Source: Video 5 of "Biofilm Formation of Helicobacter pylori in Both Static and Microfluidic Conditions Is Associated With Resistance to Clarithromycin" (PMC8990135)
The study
The authors compare clinical H. pylori strains with different resistance to clarithromycin, metronidazole and levofloxacin. They measure biofilm in static culture and in a microfluidic system (Bioflux), then examine six selected strains more closely.

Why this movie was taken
It belongs to a real-time autoaggregation assay done on each of the six strains. A live bacterial suspension (about 10^8 CFU/mL in BHI broth with 2% fetal calf serum) was put in the inlet and outlet wells of a 48-well microfluidic plate, with the medium flow not switched on, at 37°C in microaerophilic conditions. Green is CellTrace CFSE, a non-toxic dye used to make the cells visible; cells had about 10 min with it before filming. Single panel, inverted fluorescence microscope, one picture per minute for 1 h. No clock or scale bar is visible in the supplied frames, and the scale is not stated. The file has no descriptive caption; from the text order the strain is 2S, 3M or 2L, probably 2S (antibiotic-sensitive), but this is unsure.

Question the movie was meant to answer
Does the grouping of the cells, measured as the share of the field they cover, change over 1 h without flow, and by how much?

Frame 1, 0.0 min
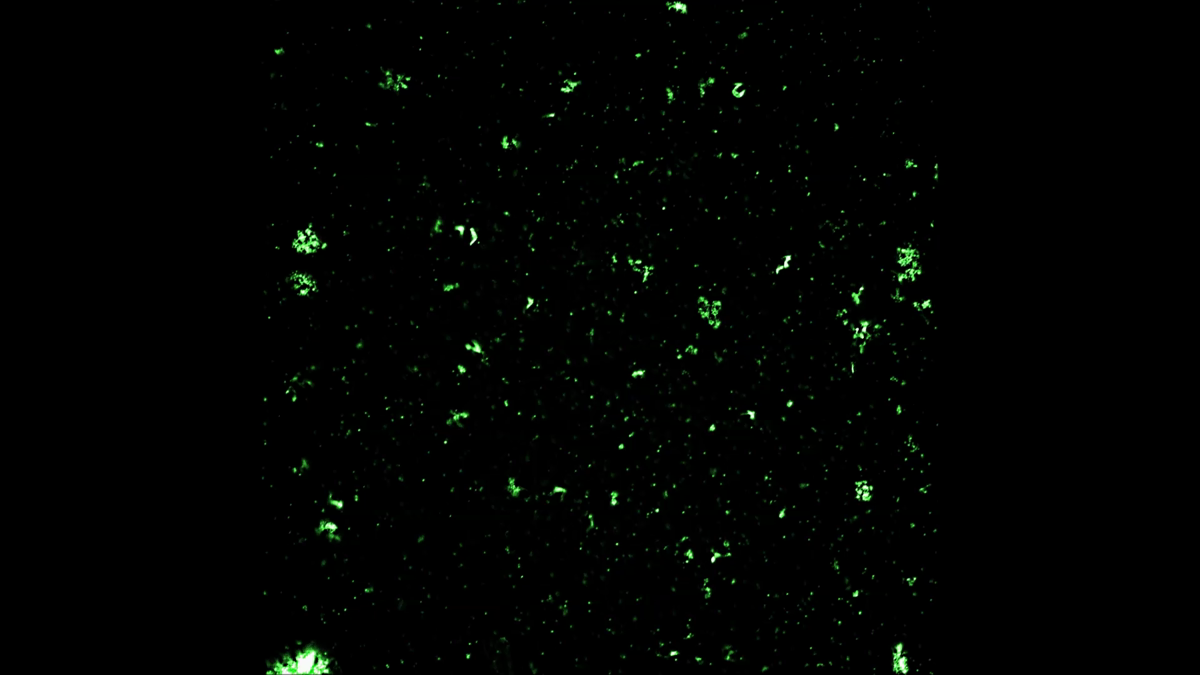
The system is a suspension of live Helicobacter pylori, a curved, flagellated Gram-negative bacterium of the human stomach, beginning to sort itself between single cells and groups. Without flow, cells should meet by swimming, Brownian motion and settling. Whether they stay together depends on their surfaces: in H. pylori strain G27, aggregation needs the outer-membrane proteins AlpA and AlpB but not flagella or extracellular DNA [PMC13393416], although flagella do contribute to mature biofilm [PMC6212823]. CFSE becomes fluorescent once esterases cleave it, and binds amines on proteins, so it shows the cells but not any matrix between them. It is not a reporter of growth or gene expression. The hour-long test is whether the bacteria gather further, read as a change in the area they cover.

At the start the population is mostly dispersed, with many small specks that are probably single cells or tiny groups, but aggregation has already begun. Scattered clusters are loose and lacy, as expected if cells stick at a few contacts without packing tightly, while one much larger, dense mass lies at the lower left edge. These groups probably formed in the culture or during the roughly 10 min of staining, or were loaded as clumps; one frame cannot separate these, nor tell settled cells from swimming ones.

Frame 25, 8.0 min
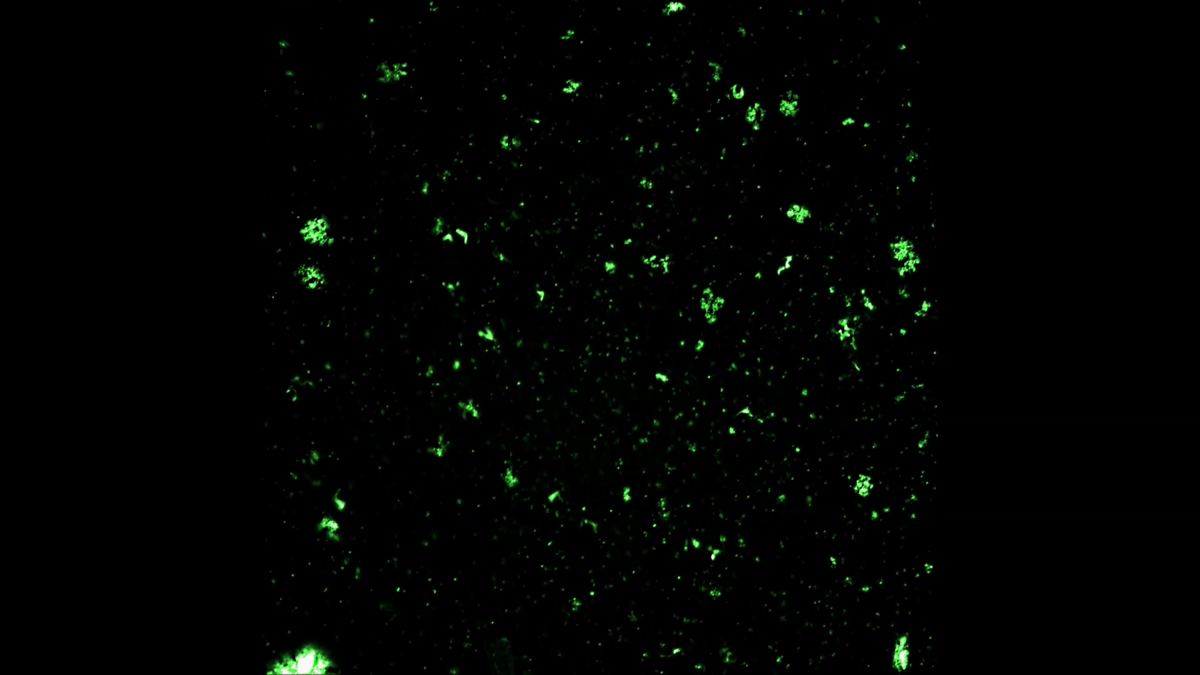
The bacteria are accumulating in the imaged plane, both as fine specks and as ready-made aggregates, rather than by single cells visibly building new groups in place. At one brightness cut-off, the specks nearly double between 1 and 8 min and the covered area rises from about 1.8 to 2.5%; the opening picture is brighter overall and makes a poor baseline.

Two lacy clusters appear near the ring-shaped group by 4 min, each almost whole between one picture and the next. A third, denser one is only a faint, diffuse glow at 7 min and is sharp at the same place by 8 min, so it probably assembled higher in the liquid and sank into focus. All three stay. This is too abrupt for growth by division, which in H. pylori takes hours, and clumps settle faster than single cells.

Clusters already present largely keep their outlines, so their cell contacts hold. Many shift slowly in different directions while others barely move, suggesting uneven attachment to the surface or weak residual currents. No clear fusion of large clusters is seen. Covered area can therefore rise through sedimentation without new cell-to-cell adhesion.

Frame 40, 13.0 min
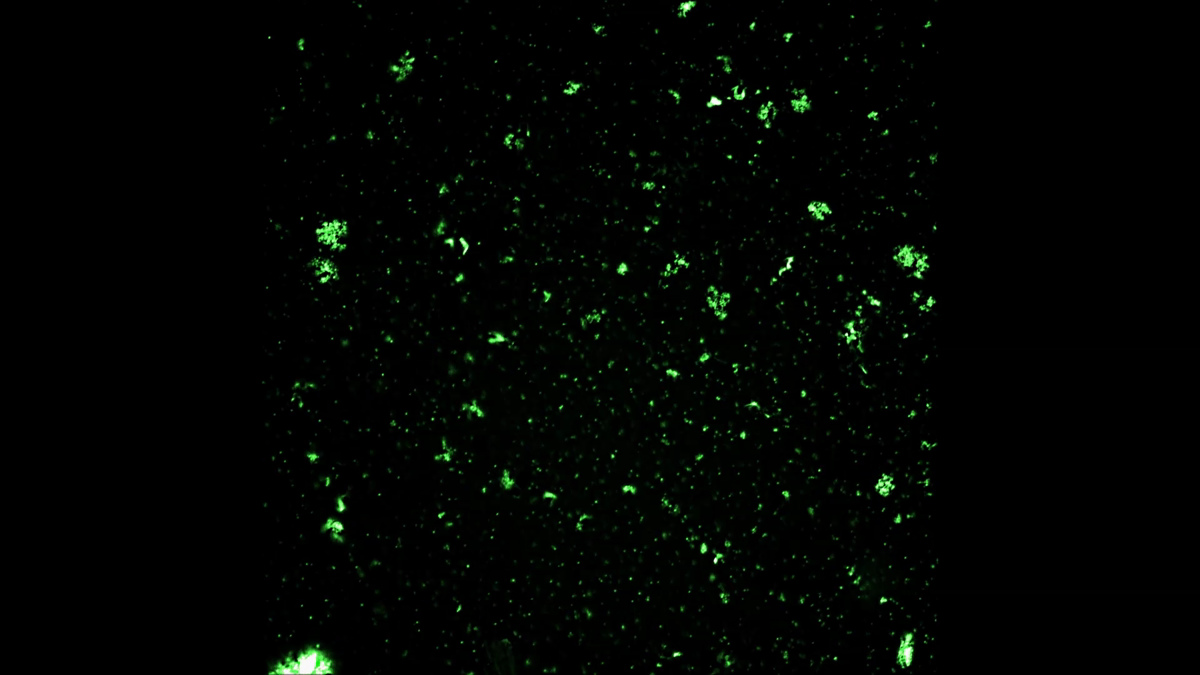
The bacteria are still accumulating by arrival, and the aggregates now behave as coherent bodies. A compact, bright group lands beside the ring-shaped one between 11 and 12 min and stays. A looser one near mid-field is a faint glow at 11 min and a lacy cluster at the same place by 12 min, which again favours sedimentation of a preformed clump. A small group also appears by 11 min at the end of an elongated aggregate and remains beside it, possibly a new attachment, though close settling would look the same.

Fine specks increase by about half over the interval and covered area goes from about 2.5 to 3.1%. Part of this is brightening, because clusters already present also grow brighter, perhaps from further dye conversion or better focus.

Many lacy clusters drift the same way, toward the right, and several turn as they go, while the ring-shaped group and the large edge mass hardly move. This shared direction favours a weak residual current acting on unevenly anchored clusters, more than the scattered motion I described earlier. Cell contacts survive the turning. The two large clusters near the left edge draw closer but have not fused.

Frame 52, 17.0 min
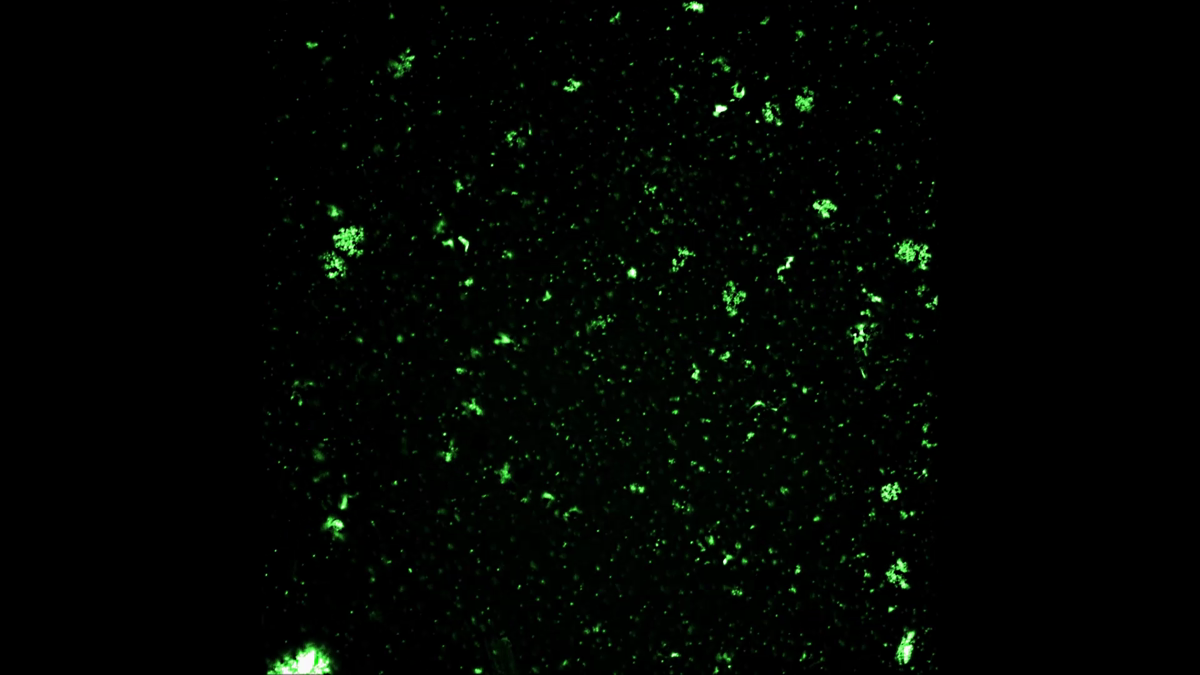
The population keeps gaining aggregates from the surrounding liquid, again with direct evidence for settling. Near the lower right, a faint, diffuse patch at 13 min gives way by 14 min to a sharp, lacy cluster at almost the same place, and it stays. A preformed clump probably sank into focus there, its cells already joined. A smaller group appears by 17 min just above the left-edge pair, too recently to tell whether it will remain. Fine specks are still increasing, but more slowly than before, and covered area reaches about 3.5%.

The left-edge pair has closed its gap, and the two clusters now appear to touch along one side while each keeps its outline. This is the strongest candidate so far for aggregates joining, but only moving together would show adhesion. Rightward drift continues for many clusters, including the lacy one at mid-field, while the ring-shaped group and edge mass barely move. So weak currents, acting on unevenly anchored groups, may be creating encounters without directed swimming. Contact alone need not increase covered area, and free cells remain abundant.

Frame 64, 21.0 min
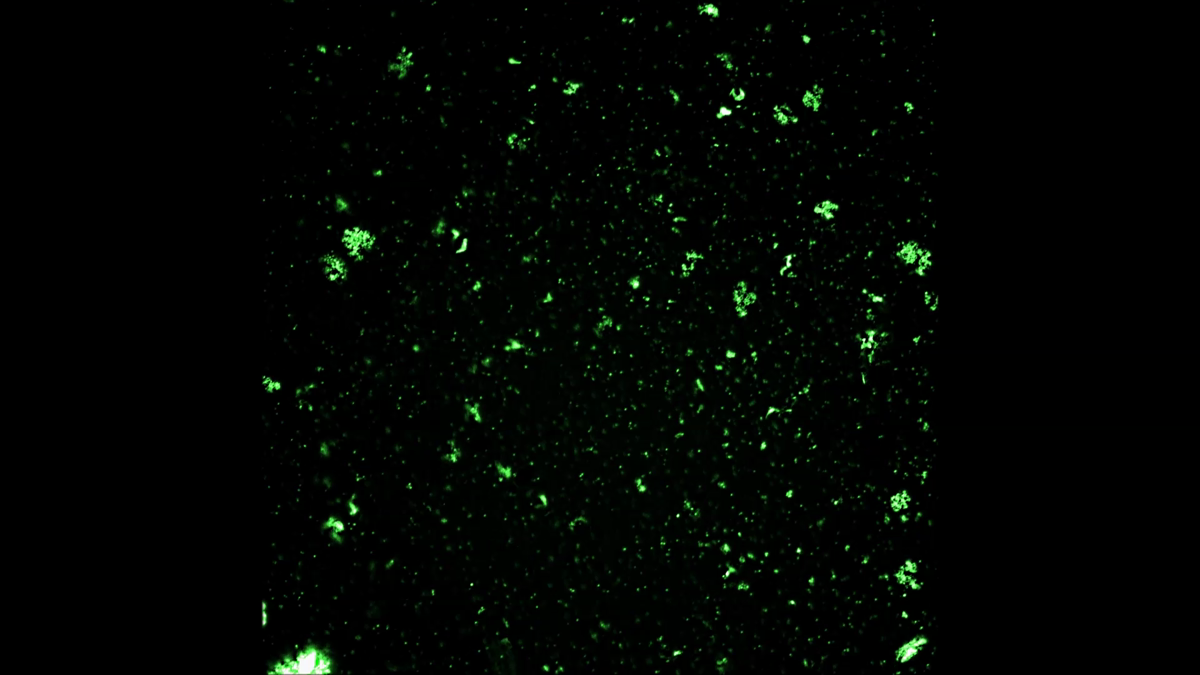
The bacteria spent this interval being carried and turned more than joining. The left-edge pair is the clearest test: the upper cluster moves rightward while the lower one hardly shifts, so the gap between them reopens. I treated their apparent contact as the strongest candidate for joining, but they did not move together. They probably only passed close, perhaps at different heights, or any bonds were too weak to resist the drift.

Adhesion within each aggregate looks stronger: the elongated group near the lower-right corner swings clockwise as one body, and the lacy clusters drift without breaking up. The small group above the left-edge pair has stayed and drifts too.

New groups now come mainly at the left margin, where two faint signals at 20.3 min are bright by 21 min. Given the rightward drift, they may be crossing into view, although sinking into focus remains possible. Arrivals elsewhere are few, and free cells remain abundant.

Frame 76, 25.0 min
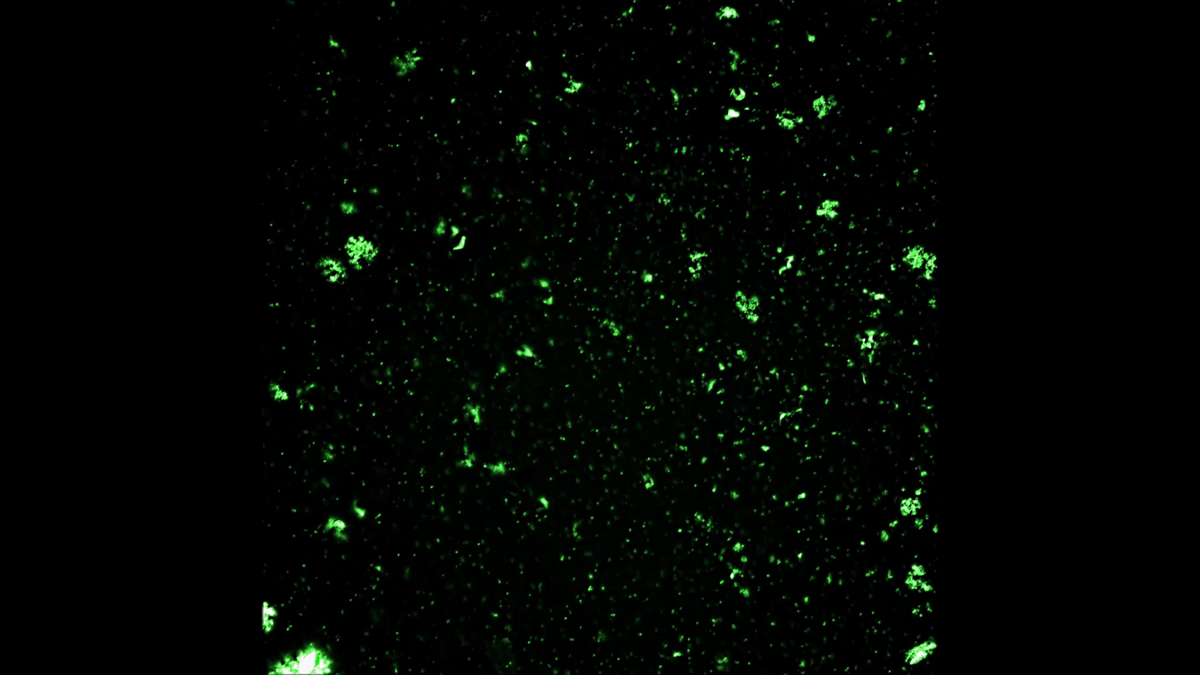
The bacterial groups are now passing through the field as well as settling into it, so covered area here is partly a balance of entry and exit. At the lower left margin a thin sliver widens steadily into a cluster cut straight by the edge of view, and its neighbour higher up moves inward. Both confirm carriage by the drift, rather than sinking, as their likely origin. A lacy group at the opposite edge has almost left. One small group does appear abruptly near mid-field by 25 min, too recently to judge.

Drift also brings separate groups closer: two left of centre, below mid-height, approach steadily but have not merged. In the left-edge pair, the upper cluster swings downward beside the lower one while their spacing stays similar. I dismissed them as only passing; a loose tether now seems possible, though unproven. Turning aggregates, including the heart-shaped one right of centre, stay intact, so their internal adhesion holds. Free cells remain abundant.

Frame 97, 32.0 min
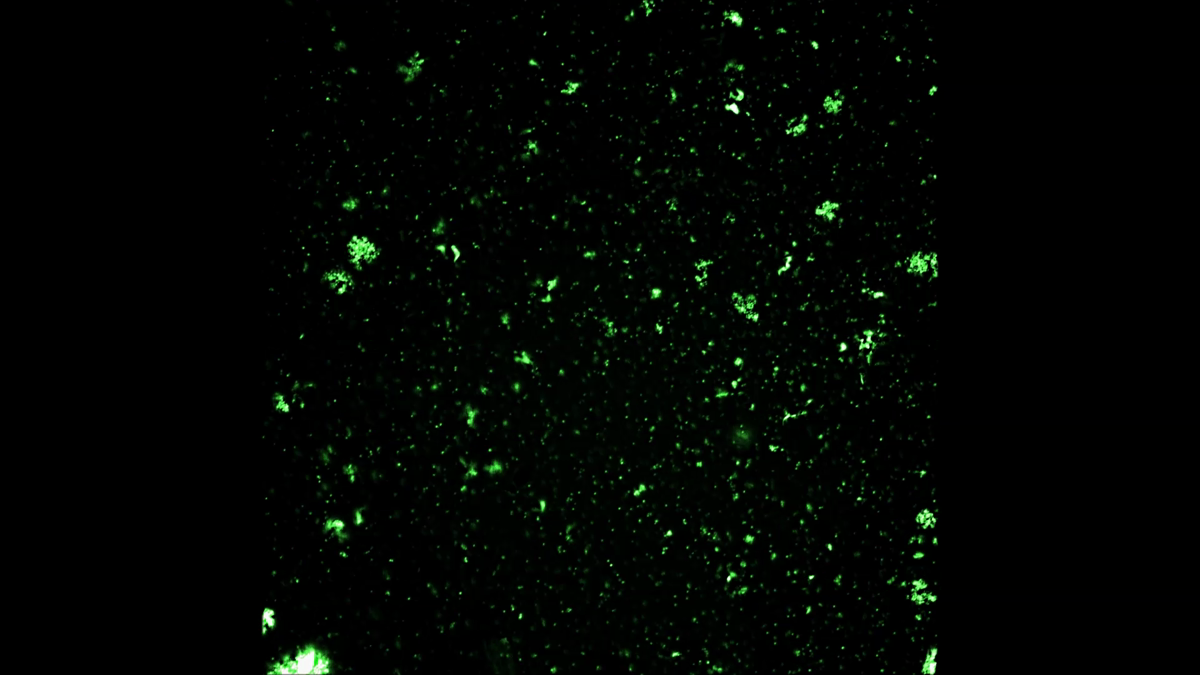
The aggregates are now mostly held in place or turning, with closer contacts in a few spots, as the shared rightward drift weakens. The heart-shaped cluster and the one that was entering at the lower left margin barely move, while groups near the right edge slide downward and outward. The residual current is probably fading or changing direction. Covered area has levelled off, at about 3.7% both at 25 and at 32 min, so arrivals no longer raise it.

The best new candidates for joining are two close approaches. The ring-shaped group and the compact one that landed beside it narrow their gap to about a third by 32 min, though a thin dark gap remains. The two groups below mid-height draw closest around 28 to 29 min and stay close to 32 min without merging. The two crescent-like groups left of centre swing back by about 50 degrees at constant spacing and a constant mutual angle, as if they were one rigid aggregate. In the left-edge pair the lower cluster now swings beneath the upper, but their spacing widens slightly, so a tether remains unproven.

Settling continues: a compact group appears by 28 min beside the branched aggregate and stays, without merging. A diffuse glow at 32 min, right of centre, may be another clump sinking toward focus.

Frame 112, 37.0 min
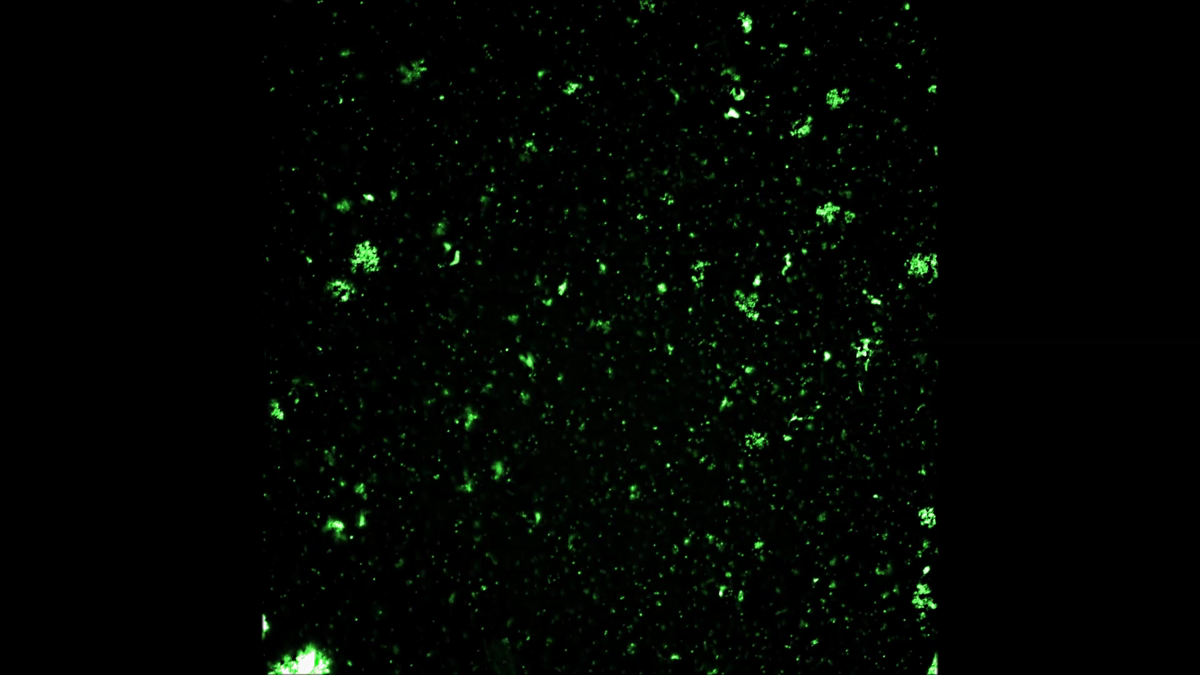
Settling still supplies ready-made groups, while several close encounters between aggregates come apart without joining. The diffuse glow right of centre resolves by 33 min into a lacy cluster at almost the same place and persists, which supports my reading of a clump sinking into focus. A group beside a lacy cluster near the right side is faint at 34 min, compact and bright by 35 min, and still there at 37 min though dimmer; another lies just above the heart-shaped cluster only at 37 min.

The ring-shaped group and its compact neighbour separate again, so their close approach made no lasting bond. The compact group beside the branched aggregate also moves away, as do the two groups below mid-height that had been approaching each other. The crescents behave differently: they turn about 40 degrees the other way, again without changing their spacing or their angle to each other, which is best explained by a firm link or a single bent aggregate.

Drift no longer has one direction: the cluster that entered at the lower left margin is now leaving. Encounters are therefore frequent, but adhesion between aggregates seems weaker than within them. Free cells remain abundant.

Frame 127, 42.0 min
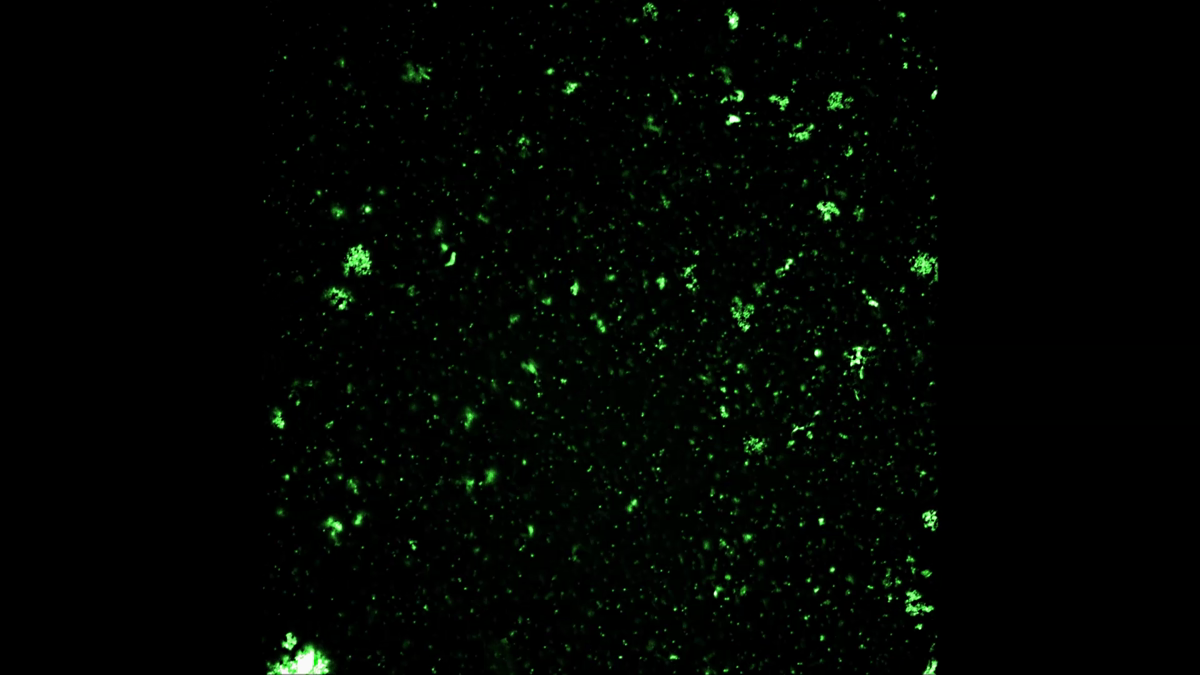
The bacteria keep supplying ready-made groups, but most new neighbours still do not bind. A small, diffuse group overlaps the upper side of the large edge mass at 39 min, but from 40 min, once sharp, it stands just clear of the mass with a narrow gap, so attachment is not shown. Another settles to the right of the ring-shaped group and stays separate. A third, bright at 39 min left of that area, turns diffuse by 42 min. It probably sank or was lifted out of the focal plane, so covered area can fall without cells dispersing; overall it stays near 3.5%.

The companion beside the lacy cluster near the right side moves off and dims, and the one above the heart-shaped cluster fades without joining. The left-edge pair drifts leftward and rotates at almost constant spacing, again compatible with a loose tether but also with shared flow. The two groups below mid-height approach once more, so their earlier separation was not final. The cluster leaving at the lower left margin has gone. Larger aggregates stay intact.

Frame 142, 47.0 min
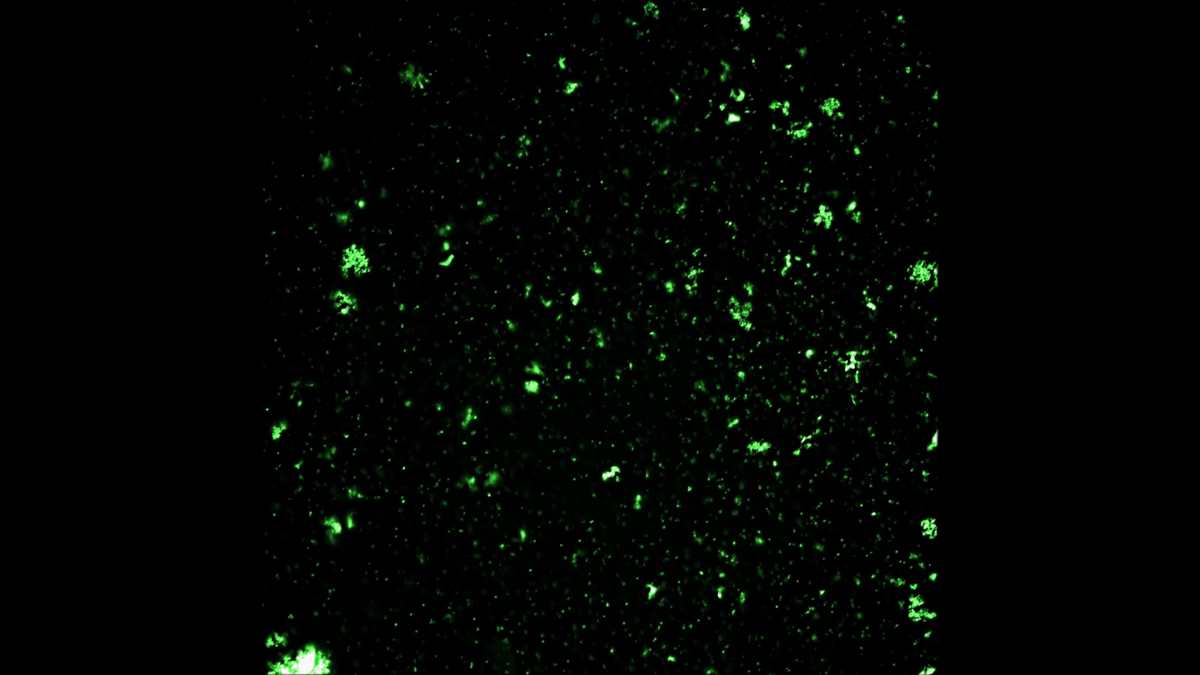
Settling dominates this interval, and the bacteria give some of its clearest examples. Left of centre, a dim patch below an existing group at 44 min is a bright cluster by 45 min and stays beside it. Lower down, a diffuse glow at 46 min becomes a compact group by 47 min. Another group, near the bottom, persists from 45 min. One above the left-edge pair appears at 45 min but dims by 47 min, so some groups only pass through the focal plane. These gains and losses nearly cancel, and covered area stays near 3.5%.

The small group beside the large edge mass slides leftward and loosens into a lacier shape without joining it. The left-edge pair keeps rotating at nearly constant spacing, so a loose tether still fits. The lacy cluster low on the right changes from round to narrow and denser, probably a flat aggregate tilting edge-on, though compaction is possible; covered area could then fall without cell loss.

